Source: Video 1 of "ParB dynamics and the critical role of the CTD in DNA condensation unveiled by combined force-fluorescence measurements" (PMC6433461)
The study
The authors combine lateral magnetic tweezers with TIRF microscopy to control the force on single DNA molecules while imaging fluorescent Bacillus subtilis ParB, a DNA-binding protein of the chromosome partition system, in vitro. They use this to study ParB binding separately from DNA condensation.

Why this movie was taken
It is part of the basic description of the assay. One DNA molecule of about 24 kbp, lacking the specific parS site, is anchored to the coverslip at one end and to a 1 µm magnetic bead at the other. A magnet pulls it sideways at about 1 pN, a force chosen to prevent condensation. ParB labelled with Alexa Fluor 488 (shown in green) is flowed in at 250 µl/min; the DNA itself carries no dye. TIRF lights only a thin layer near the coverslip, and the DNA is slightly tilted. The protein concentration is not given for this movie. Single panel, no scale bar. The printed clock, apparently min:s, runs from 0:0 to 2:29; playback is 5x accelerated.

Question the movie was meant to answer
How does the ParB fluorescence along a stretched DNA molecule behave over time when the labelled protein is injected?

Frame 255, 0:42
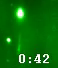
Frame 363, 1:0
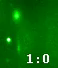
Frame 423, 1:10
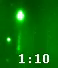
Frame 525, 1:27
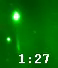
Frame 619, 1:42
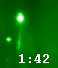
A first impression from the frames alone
The stretched tether slowly shortens although it was held at a force meant to prevent condensation. Frames: the bead moves gradually toward the anchored end between about 0:47 and 1:42. The notes measure about 14% with no lasting recovery. The bead brightens over this period and its sideways jitter does not grow, which argues against a steeper tilt and against a weaker pull. Established: the condensation force is reported near 1 pN at 1 µM ParB dimer (cited in the notes). Inference: slow, distributed ParB bridging at marginal force may coexist with an extended, fluorescent line, so binding and condensation may not be fully separated here. Repeated surface catching of the bead is the main rival.

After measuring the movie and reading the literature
Stretched DNA shortens despite the anti-condensation pull
In this movie one DNA molecule coated with the protein ParB slowly loses about 14% of its length in the 70 seconds after flow stops, under a pull said to prevent shrinkage, until its bead sticks; the cause is untested.

What cannot be shown comes first. None of the movies opened has bare DNA, a bridging mutant or a force step under matching conditions, so the cause of this shortening is untested. The counts also limit it: of three ParB-coated molecules with a free bead, Video 1 creeps, Video 2 loses 6-7% in about 8 s, and Video 7 holds its length until force is lowered. The published 500 nM kymograph is level too.

The shortening itself is real. With stage drift removed, anchor-to-bead distance falls from 37.99 to 32.83 px, 13.6%, at about 0.08 px/s. Drift ran the other way and hid the start: the creep is under way by 0:34, soon after the bead swings round. That swing resembles the end of flow in the paper's own test. The authors quote about 3.5 pN in flow and 1 pN without, so the DNA probably began to shorten when its tension dropped.

The bead is mobile until frame 635, apart from one quiet spell at 307-309, and a ramp fits better than a staircase. Then it freezes. The stable final length is a stuck bead, not a balance of forces. Video 2 ends the same way: both molecules that shortened brightened and stuck, which favours some part for the bead or surface.

A weakening magnet is unlikely because sideways motion does not grow, though friction could mask it. DNA adsorbing from the anchor is unlikely because the pivot does not move progressively, though its intervals are wide. Line brightness neither proves nor excludes compaction.

My preferred explanation, at about 45%, is weak ParB bridging at a force marginal for this tether. ParB condenses DNA against about 1 pN at 1 uM, with spread between molecules, and lateral tweezers can overestimate force. Against it, 250 nM should condense only at lower force, and one rough force estimate here is above 1 pN. Capture of the tether end by other ParB-coated DNA on the bead, which the paper says is present, and bead-surface contact remain open.

The paper does not report the shortening; it uses Video 1 for fluorescence and says 1 pN prevents condensation. This is an unremarked caveat about one example molecule, within a known behaviour. It does not show that the assay fails to separate binding from condensation. A useful test would track length with and without ParB, then step to 2-4 pN before the bead sticks.

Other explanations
1. Tether end captured on the bead by bridging to other ParB-coated DNA there, about 25%. FOR: the paper says beads carry extra DNA; ParB bridges separate duplexes; bead brightens in 2 of 2 shortening molecules; loss of about 5 px is roughly bead size at the assumed scale. AGAINST: not directly seen. Test not possible here: the bead-proximal DNA is dim.
2. Bead-surface contact, with brief catching, about 20%. FOR: 2 of 2 shortening molecules end frozen; lag-1 autocorrelation of sideways motion rises from 0.11 to 0.32-0.44, suggesting drag; the quiet spell at 307-309 precedes a faster stretch. AGAINST: no other pauses before 635; ramp beats staircase; a released bead should move back out.
3. Magnet force falling or slow relaxation after flow, about 5%. AGAINST: variance does not grow, though surface damping could mask it; creep lasts over 60 s, the swing about 2 s.
4. DNA adsorbing to glass from the anchor, under 5%. AGAINST: swing pivot at rows 51.2, 50.5, 48.9, 50.4, no progressive move; but intervals are wide and the third window did shift about 2 px before returning.
5. Tilt, focus or stage drift, under 3%. AGAINST: drift is opposite in sign; a bead nearing the surface should lengthen the projection.

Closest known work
Nearest: PMC4333373 (opened), vertical tweezers. Condensation threshold rises linearly with ParB to about 2.1 pN, about 1 pN at 1 uM, varying between molecules; bridging in cis and trans. Same: ParB shortens DNA without parS against force. Differs, and all that is left as new: one molecule, imaged with fluorescent ParB, losing 14% slowly at a nominally non-permissive lateral force. Its supplement was not available to me.
PMC5831119 (opened): same instrument; 0.9 to 0.3 pN drop condenses DNA uniformly; friction makes lateral force overestimated. Differs: shortening after force reduction.
PMC6433461, source (opened): shortening within seconds at 0.2 pN; none claimed at 1 pN.
PMC8299390 (passages opened): with CTP, maximum permissive force depends on number of parS.
PMC10681803 (Methods passages opened): stepped force-extension with CTP; surface-adhered beads excluded.
PMC11317135, PMC5731820: abstracts only.

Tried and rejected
Stage drift: opposite sign. Staircase versus ramp: ramp preferred. Pause detection: 307-309 only, before the final freeze. Pivot migration: none progressive. Growing sideways jitter: not found. Softer longitudinal motion: rises, then mostly returns; bead catching or centroid noise could explain it, not used. Absolute force: scale unknown, centroid affected by saturation and rotation. Raw Video 7 slope of 0.008 px/s: not a real creep, as extension measured from its own anchor end scatters 41.1-42.1 px without a clear trend. Video 2 drift: anchor end moves only 75.3 to 74.2 px, so its shift is real; a faint speck tracked there wandered 2 px and was not trusted. Positive control: the tracker follows the known Video 7 collapse from 21 to 50 px.

